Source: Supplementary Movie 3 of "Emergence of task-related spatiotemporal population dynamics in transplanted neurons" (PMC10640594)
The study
The authors put embryonic (E18) mouse cortical cells into a stroke cavity in the primary motor cortex of adult wild-type mice, and follow the grafted neurons for months with a head-mounted one-photon miniscope and an implanted prism lens.

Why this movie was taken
It is part of the test of low-frequency alternating current stimulation (ACS) applied through skull screws around the cavity, about 14 weeks after implantation. Only donor neurons carry the calcium indicator GCaMP6f (Syn1-Cre or CaMKIIα-Cre driven), so bright spots are grafted neurons and brightness reports calcium; host cells are unlabelled. The display is greyscale on black and looks processed; whether it is one trial or an average is not stated. The stimulus in the study was a 1 Hz sine wave, 200 µA, 5 s on. A bar at the top, marked STIM OFF, STIM ON, STIM OFF, is empty at the start and red at the end, apparently showing progress; its equal thirds suggest 5 s each. The printed clock runs from 0.0 to 14.9 s, 10 frames per second. No scale bar; the imaging field was about 600 × 950 µm.

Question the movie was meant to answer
Does the calcium activity of the grafted neurons differ between the stimulation period and the periods without it, and if so, in which cells and how?

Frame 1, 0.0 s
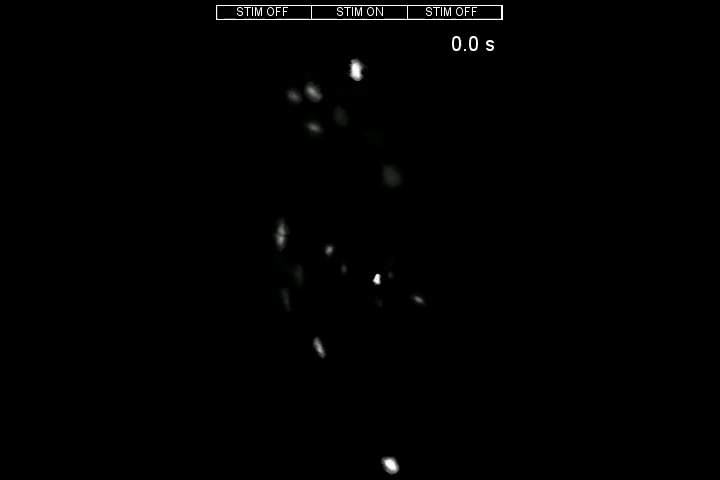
The system is a graft of embryonic cortical neurons that has lived about 14 weeks in a stroke cavity in adult motor cortex, long enough for donor cells to mature and possibly to receive synapses from the host. When a neuron fires, voltage-gated channels admit calcium, GCaMP6f binds it and brightens, and the signal then fades over hundreds of milliseconds as calcium is pumped out and unbinds, so each spot is a smoothed record of one donor cell's recent spiking. Host neurons, glia and vessels are present but unseen.

The experiment asks whether a slow alternating field, reversing once per second, changes this firing. It could polarise grafted neurons directly or act through host neurons that drive them, and either route could excite some cells and quiet others.

Before stimulation, the graft already appears unevenly active: of roughly 17 discernible neurons, three widely separated ones are very bright, while most are faint or intermediate, including adjacent cells. That argues against the whole graft being co-active at this instant. Still, one frame cannot separate recent spiking from differences in indicator level or focal depth, and the dark gaps may hold silent neurons or cells removed by processing. The coming seconds provide each cell's own baseline.

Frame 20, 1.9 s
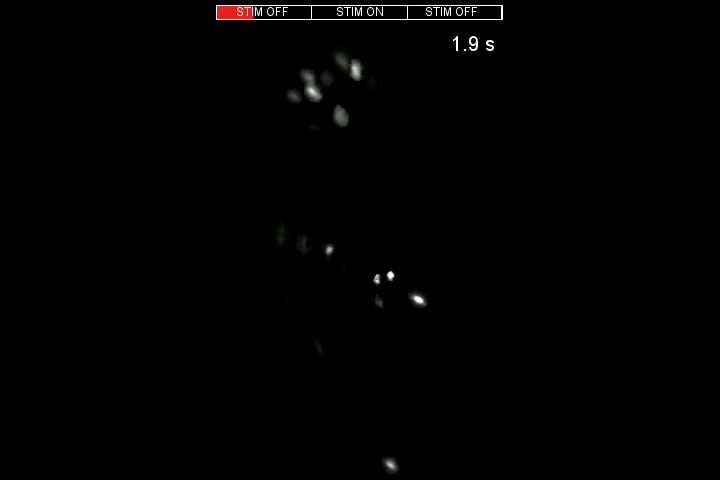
Without any stimulus, the grafted neurons are already firing spontaneously, each on its own schedule. Individual cells brighten within one or two 0.1 s frames, as expected when a spike or short burst admits calcium faster than it is cleared. They then fade exponentially, with a time constant of about 0.4 to 1.2 s that belongs to the cell: the leftmost neuron fades at the same rate before and after its 1.1 s rise. Decays this clean suggest denoised, model-fitted signals, as miniscope software can produce (PMC5871355), so fading speed alone says little about spike number.

The brightest neuron of the upper group fades almost away and lights again by 1.9 s; the isolated far neuron fades, flares by 1.3 s and fades again. In the upper group, four previously dark neurons switch on one after another from about 1.0 s, in no consistent spatial order, which argues against a travelling wave or one synchronous burst. Two neurons in the middle group jump early and step up again between 1.3 and 1.8 s, so they keep spiking, and a small neuron near them flares at 1.2 s. Their elongated neighbours only decline.

So much of the initial unevenness reflected recent activity, and some of the dark gaps held silent cells. Any stimulation effect must exceed this lively baseline.

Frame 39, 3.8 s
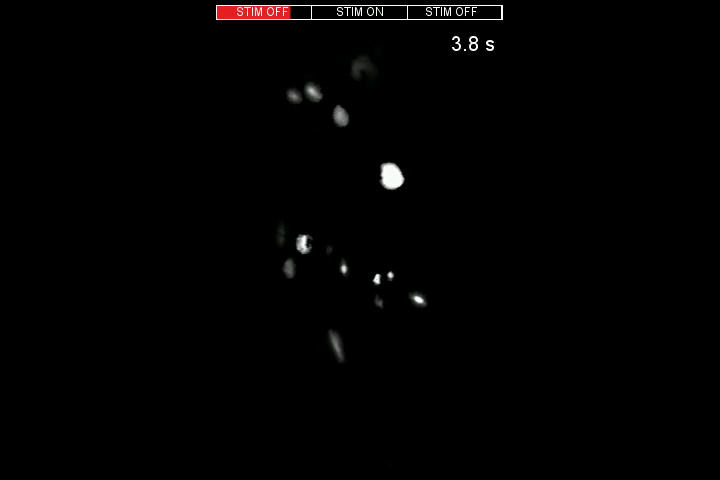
Still without stimulation, the grafted neurons now show a partly coordinated event. Between 2.2 and 2.5 s they light in sequence: the uppermost elongated neuron of the middle group and part of the top-edge cluster at 2.2 s, the ring-shaped middle-group neuron and the egg-shaped neuron at 2.3 s, the rest of the top-edge cluster at 2.4 s and the leftmost neuron at 2.5 s. The leftmost cell's nearest neighbour also rises, in two steps by 2.6 s, while two other upper-group cells only fade. A shared but selective synaptic drive, from the host or within the graft, could do this, though chance coincidence is possible in a single instance.

The top-edge cells then fade within about a second, while the egg-shaped neuron stays bright because it carries a larger calcium load and refires at 3.2 s. Meanwhile the isolated far neuron falls silent.

By 3.7 s a large neuron between the groups flares from darkness within 0.2 s, as the ring-shaped neuron fires again and a large elongated cell beyond the middle group lights; a small middle-group neuron had built in steps from 3.0 to 3.4 s. The baseline thus includes clustered, large transients, so neither brightness nor coincidence alone will identify a stimulation effect.

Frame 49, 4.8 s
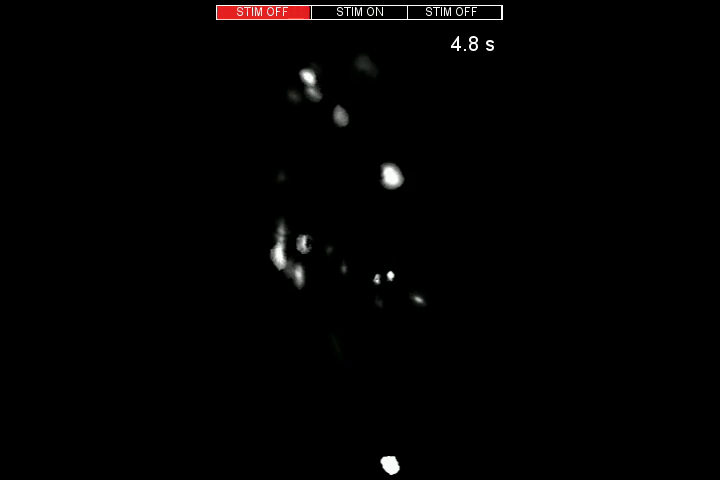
The graft ends its first unstimulated period with another cluster of spontaneous firing. The isolated far neuron is silent at 4.0 s, refires by 4.1 s and stays saturated through 4.8 s, suggesting a sustained burst or a very large calcium load. A small neuron between the upper and middle groups also lights at 4.1 s and clears most of its calcium within 0.7 s; decay rate differs between cells here, so this need not mean that it fired less. The large neuron between the groups gains once more at 4.0 s before declining.

By 4.6 s the egg-shaped neuron refires as a middle-group cell flares from darkness. An upper-group neuron follows at 4.7 s and adjoining elongated cells of the middle group at 4.8 s. This staggered recruitment over about 0.3 s could reflect shared synaptic input, though independent firing or overlapping fluorescence could mimic part of it. The large elongated cell beyond the middle group only declines.

The bar has not quite reached STIM ON, so stimulation should not have caused this cluster. Its calcium will linger into the stimulated period; only new rises there could count as responses.

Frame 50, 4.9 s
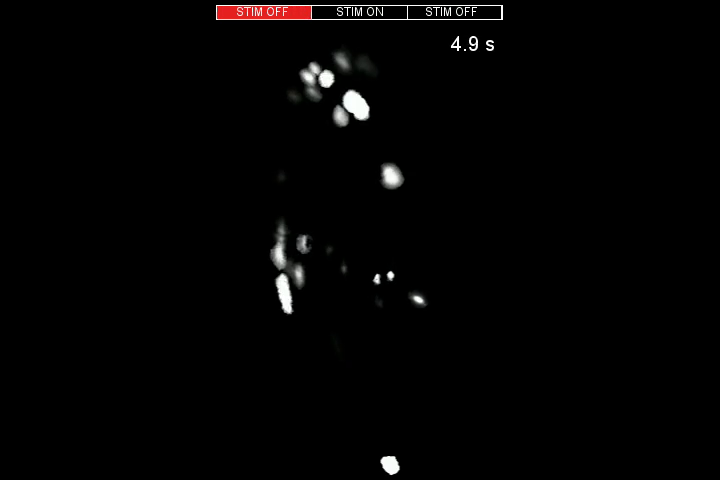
Several grafted neurons fire almost together, the sharpest multi-cell recruitment so far: about nine or ten of some forty cells rise within one 0.1 s frame, against at most four before. A round neuron and a large two-lobed profile (perhaps two overlapping cells) in the upper group go from dark to saturated, as does an elongated neuron in the middle group. Two more upper-group cells rise to intermediate levels, while the egg-shaped neuron and the slender neuron beyond the middle group brighten further.

The separation of these cells suggests a shared drive, probably synaptic, rather than spread from neighbour to neighbour. It is selective: the upper-group cell that fired at 4.7 s, the large neuron between the groups and other middle-group cells keep clearing calcium, which also argues against a global electrical artefact.

The bar has only just reached the STIM ON boundary, so this could be a spontaneous event or the first response if display and current are offset by a frame. A sine starting from zero would initially be weak, making so prompt a direct response less likely.

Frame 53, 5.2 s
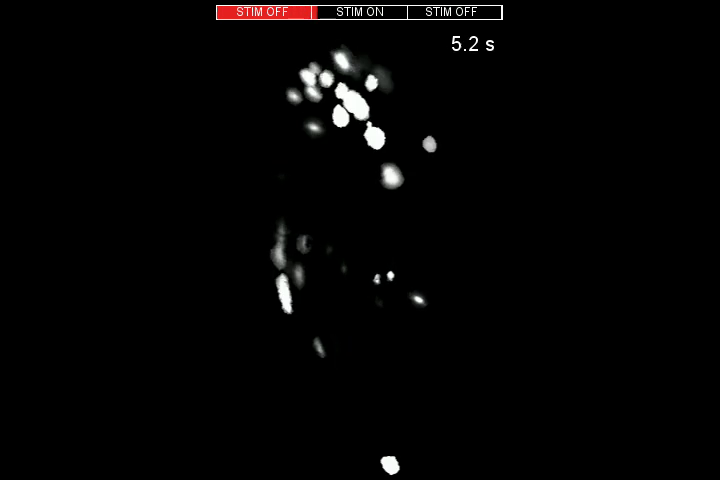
The graft's recruitment continues into the first 0.2 s of the stimulation period, enlisting about as many neurons again as the 0.3 s before it. At 5.0 s the leftmost upper-group neuron, a detached neuron beside that group and a narrow one beyond the middle group take up calcium. At 5.1 s three more appear in or next to the upper group, including the one at its lower edge, already saturated. By 5.2 s about half a dozen upper-group cells rise, some from darkness and others from a fading signal, so these are new firing rather than leftover calcium.

No wave crosses the tissue, and the middle group only holds or declines, so the excitation is selective. A 1 Hz sine starting from zero would near its first peak at about 0.25 s; onsets that grow again from 5.0 to 5.2 s could fit a strengthening field, acting directly or through host synapses. However, the largest single step came at 4.9 s, at the boundary itself, so a spontaneous network event still spreading remains possible. The detached neuron is already clearing calcium after a single onset.

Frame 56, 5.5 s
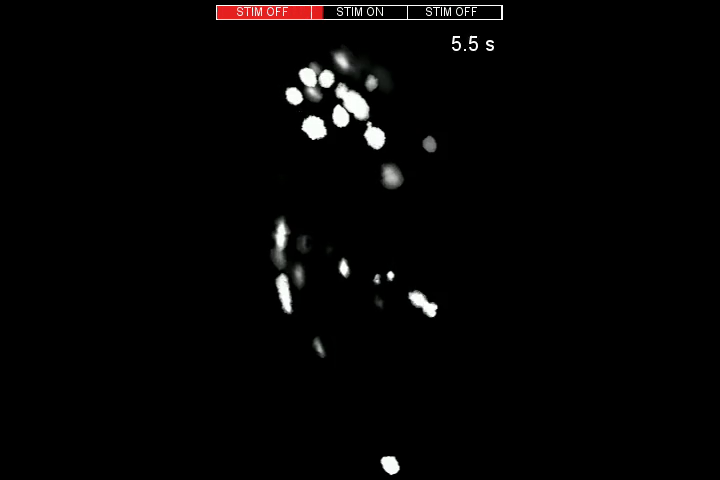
The graft's recruitment now extends beyond the upper group, so the selectivity for that group noted at 5.2 s was temporary. Several upper-group neurons reach or hold saturation by 5.4 s, and a large round neuron beside the leftmost cell climbs in steps until 5.5 s, which suggests continued spiking. At 5.4 s an elongated middle-group neuron flares, as does a previously dark cell touching the slender neuron beyond that group; at 5.5 s the slender neuron refires and a small neuron between them lights.

A 1 Hz sine starting at 5.0 s would be falling from its first peak to zero here. Onsets this late could reflect indicator lag, cells that respond at different phases, or synaptic relay through graft or host. A continuing spontaneous event is still possible.

The detached neuron, the large neuron between groups and the top-edge cells keep clearing calcium, so even near neighbours differ. Whether firing repeats at 1 s intervals would help to test entrainment.

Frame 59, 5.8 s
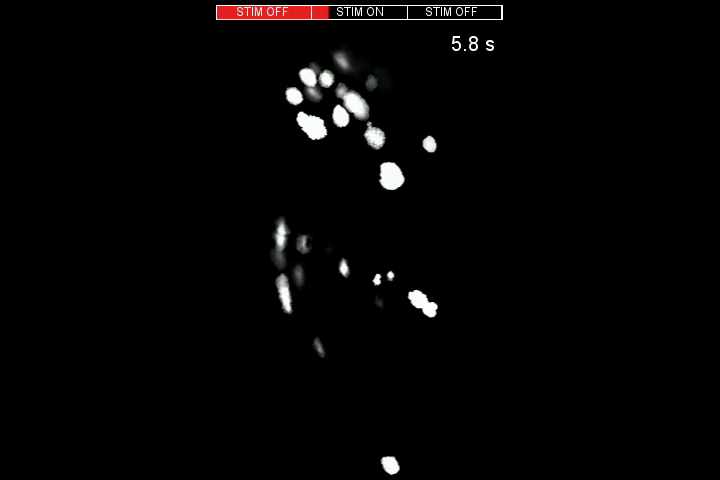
Neurons that were quiet during the first half-second of stimulation now fire as several early responders clear calcium, so activity is passing between cells rather than rising uniformly. The large neuron between the groups, fading until 5.5 s, saturates within 0.1 s, as a previously dark cell flares against the bright round neuron in the upper group. A small neuron beyond the middle group follows at 5.7 s; at 5.8 s the detached neuron refires and a ring-shaped middle-group cell rises modestly.

If the sine began at 5.0 s, the field is now reversed, near its opposite peak at 5.75 s. Cells oriented differently could be excited by opposite polarities, but synaptic relay or spontaneous firing fits too: the large neuron also flared without stimulation. The detached neuron's 0.8 s interval does not yet show 1 Hz entrainment.

In the two-lobed profile, the smaller lobe fades sooner, which favours two overlapping neurons.

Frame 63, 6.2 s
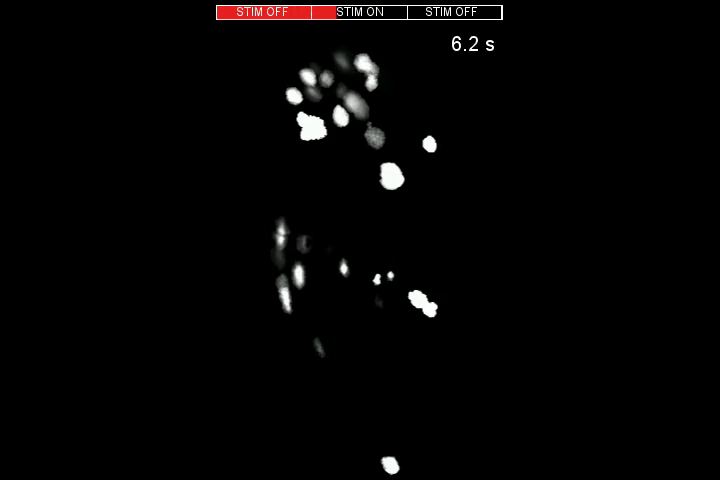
The graft reaches its widest recruitment at 5.9 s, with about 33 of some forty visible profiles bright, and then thins into scattered firing, with no repeat of the broad burst one stimulus cycle later. At 5.9 s, two or three touching neurons at the top edge of the upper group brighten together within 0.1 s, then begin to fade by 6.2 s. Shared input could explain this, though overlapping fluorescence may exaggerate the synchrony. A dark area beside the saturated large round neuron starts to brighten before 5.9 s and saturates by 6.0 s, probably another overlapping cell. The detached neuron completes its rise, and a slim middle-group neuron rises at 5.9 s and again at 6.2 s.

If the sine began at 5.0 s, these onsets run from late in the reversed phase to near the second forward peak at 6.25 s, so no single phase drives them all. Several upper-group cells recruited around 5.0 to 5.5 s, including the lower-edge neuron, keep clearing calcium through 6.2 s, which weakens the case for strict 1 Hz entrainment. Saturated cells could still hide further spiking.

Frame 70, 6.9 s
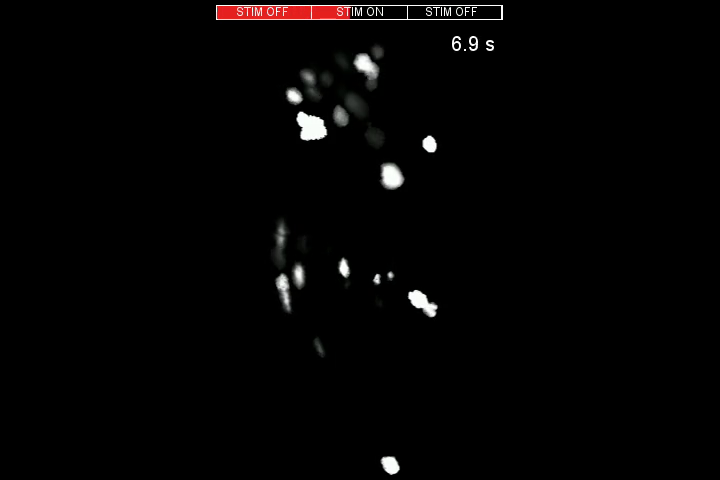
The graft is mostly recovering rather than answering the second stimulus cycle with another broad burst. The lower-edge neuron and most of the upper-group cells recruited around 5.0 to 5.5 s clear calcium smoothly through 6.9 s. That is a second cycle without visible refiring, which further weakens cycle-by-cycle entrainment of these cells. Adaptation or local inhibition could limit them, but a spontaneous burst dying away would look the same.

New firing is sparse and staggered. Part of the top-edge cluster refires at 6.3 to 6.4 s, about half a second after its last burst, while its lowest cell keeps fading. In the middle group, the upper part of an elongated profile flares by 6.6 s as its lower part changes less, suggesting two overlapping neurons. Its neighbour refires at 6.8 s, and a dark cell above the top edge lights weakly at 6.9 s. Assuming the sine began at 5.0 s, these onsets span both polarities.

The large neuron between the groups has been dimming from its rim inward since about 6.0 s. The far neuron's centre stays saturated, but its unsaturated rim dims and re-expands near 6.5 and 6.9 s, so this cell is firing repeatedly; its calcium cleared much faster than this before stimulation. The detached neuron and the large round neuron are saturated throughout, so new spikes in them cannot be seen.

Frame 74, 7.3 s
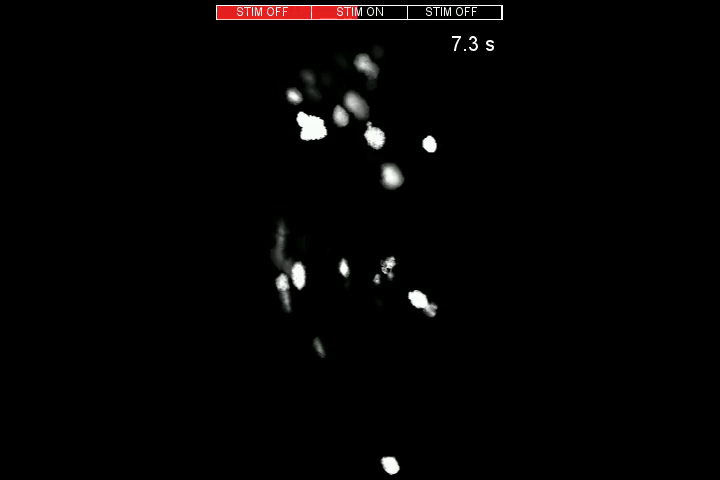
A few upper-group neurons fire together again, in the third stimulus cycle. At 7.2 s two adjoining oval neurons brighten within one frame, and the neuron at the group's lower edge begins to rise beside them, then nears saturation by 7.3 s. The larger oval cell is already clearing calcium by then, so its input or firing was shorter. A coincidence of this size is expected by chance at this firing rate, although the cells' adjacency is suggestive.

If the sine began at 5.0 s, this is close to a forward peak at 7.25 s. The lower-edge neuron last rose at 5.1 s, at a similar phase two cycles earlier, and skipped the cycle between. It could follow the field only intermittently, but two events cannot exclude chance or network bursting.

Recruitment in the middle group is more gradual. An oval neuron builds from 7.1 to 7.3 s, while the lower part of the uppermost elongated profile rises. At 7.3 s a textured cell lights between this group and the slender neuron.

The top-edge cluster and the large neuron between groups keep clearing calcium, so the drive remains selective.

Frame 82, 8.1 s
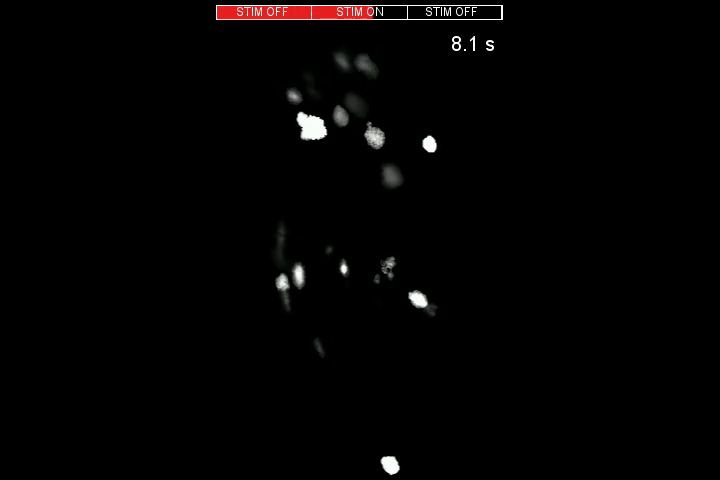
The graft is mostly clearing calcium after the 7.2 s burst, and firing stays sparse through the next reversal of the field. The lower-edge neuron reaches saturation at 7.4 s, holds it to 7.6 s and then fades steadily, as after a short run of spikes. The larger oval cell beside it and the large neuron between groups dim smoothly, while the oval middle-group neuron slowly leaves saturation.

New firing is limited to a few cells. A nearly dark neuron beside the top-edge cluster flares by 7.6 s without its neighbours, and the smaller oval cell gains slightly at 7.7 s. In the middle group, a small dark cell lights weakly by 8.0 s, and the upper part of the lower elongated profile refires at 8.1 s while its lower part hardly changes, supporting two overlapping neurons.

If the sine began at 5.0 s, the reversed peak at 7.75 s recruits few visible cells, and these onsets share no phase. Independent spontaneous firing explains them as well as the field does.

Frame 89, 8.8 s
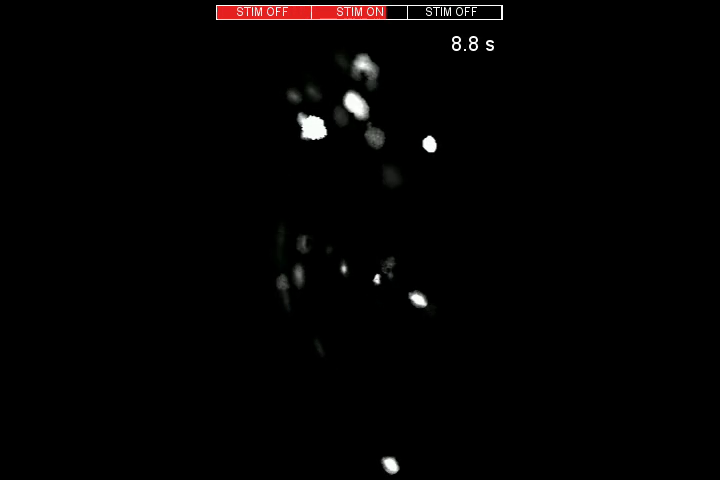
The upper group fires in two steps after a pause. The lower-edge neuron refires alone at 8.2 to 8.3 s, about one second after its 7.2 s rise. At 8.5 s the larger oval neuron goes from nearly dark to saturated within one frame, and most of the top-edge cluster flares with it; a dim cell near the leftmost neuron rises slightly by 8.6 s. In the same window the dark ring-shaped middle-group cell lights modestly, and a small neuron toward the slender cell flares. Shared input across groups is plausible, but five cells together can also coincide by chance at this firing rate.

If the sine began at 5.0 s, the lower-edge neuron has now risen at 5.1, 7.2 and 8.2 s, always early in the forward half-cycle, though not at 6.2 s. It is the best candidate so far for a loose phase preference, but three events in one of some forty cells could be chance. The 8.5 s group instead falls near the zero crossing, and the larger oval neuron's interval of 1.3 s argues against strict entrainment.

The far neuron's saturated area now shrinks steadily at the cell's usual fast rate, without the re-expansions seen earlier, so its repeated firing has probably stopped.

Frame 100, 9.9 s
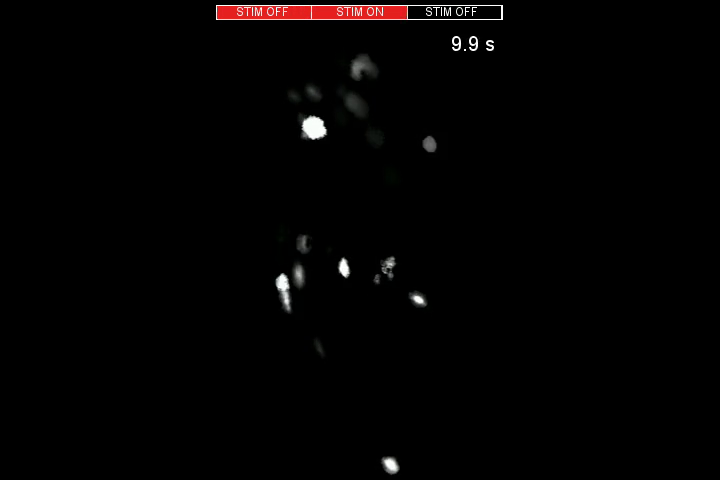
As stimulation ends, the upper group quietens and the middle group takes over the firing. The larger oval neuron clears calcium steadily after its 8.5 s burst, but part of the top-edge cluster still refires weakly at 9.2 and 9.6 s. The large neuron between the groups fades almost to dark, and the detached neuron leaves saturation at about 9.2 s, then falls as fast as it did before, so its firing had probably stopped by about 9.0 s.

The ring-shaped middle-group cell flares by 9.2 s and then fades, while a textured cell near the slender neuron builds until about 9.3 s. From 9.6 s a small neuron toward the slender cell brightens. The lower part of an elongated profile lights at 9.8 s, as the far neuron refires, and its upper part follows at 9.9 s with its oval neighbour. The 0.1 s gap supports two overlapping neurons with shared or coincident input.

If the sine began at 5.0 s, the first onset falls near a forward peak but the later cluster follows the reversed peak at 9.75 s. Opposite polarity preferences are possible, but similar clusters occurred without stimulation.

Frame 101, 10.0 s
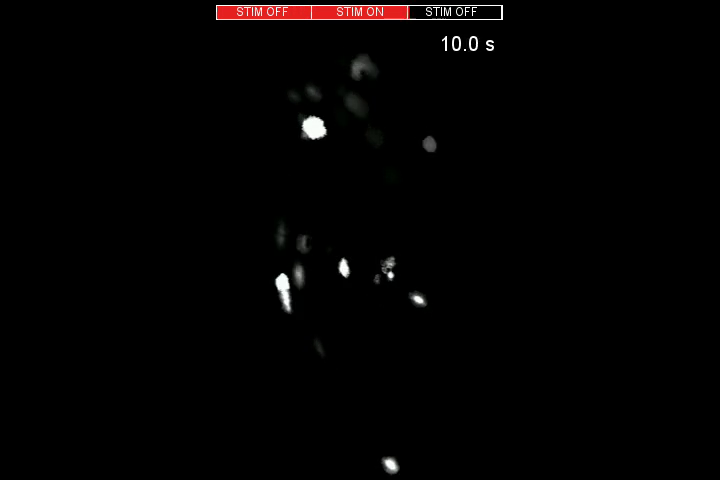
The graft crosses the end of stimulation without an abrupt change: the small middle-group cluster that began at 9.7 s simply continues. In this single 0.1 s step, a small round neuron at the lower edge of the textured cell goes from dim to near saturation while the texture above it hardly changes, so it is probably a separate, overlapping neuron. A nearly dark elongated cell beside the ring-shaped neuron starts to brighten weakly, and the elongated profile gains calcium along its length.

GCaMP6f takes tens of milliseconds to report spikes, so these rises may reflect firing just before the current stopped and cannot be assigned to its removal. A sine ending on a whole cycle would also stop near zero, giving the cells little abrupt voltage change.

The upper group, which fired so sharply at the 4.9 s boundary, shows no new firing here. There is no sign yet of an off-response or rebound, nor of suddenly silenced cells.

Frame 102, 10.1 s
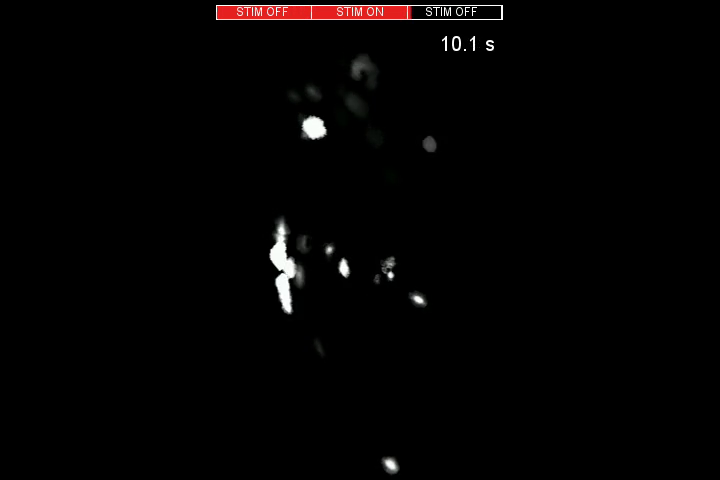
The middle group fires in its sharpest burst so far, within 0.1 s and just after the current should have stopped. A large neuron goes from dark to saturated, as does a smaller cell touching it. The elongated cell above, only beginning to brighten at 10.0 s, rises strongly, and the lower half of the elongated profile joins its already saturated upper half.

Overlapping fluorescence could exaggerate the synchrony among these touching cells. A separate small neuron roughly 100 µm away lights in the same step, which fits shared synaptic drive, but only weakly: at this rate of firing, coincidences of four or five cells are expected even among independent neurons. Any drive is selective: the ring-shaped neuron and the oval cell against the cluster do not rise, and the upper group stays quiet.

This is the first candidate for an off-response, perhaps rebound as the field ends. Yet recruitment here had been building since 9.7 s, so it may be the peak of an ongoing network burst. Like the 4.9 s burst in the upper group, it coincides with a boundary, but one trial cannot exclude chance.

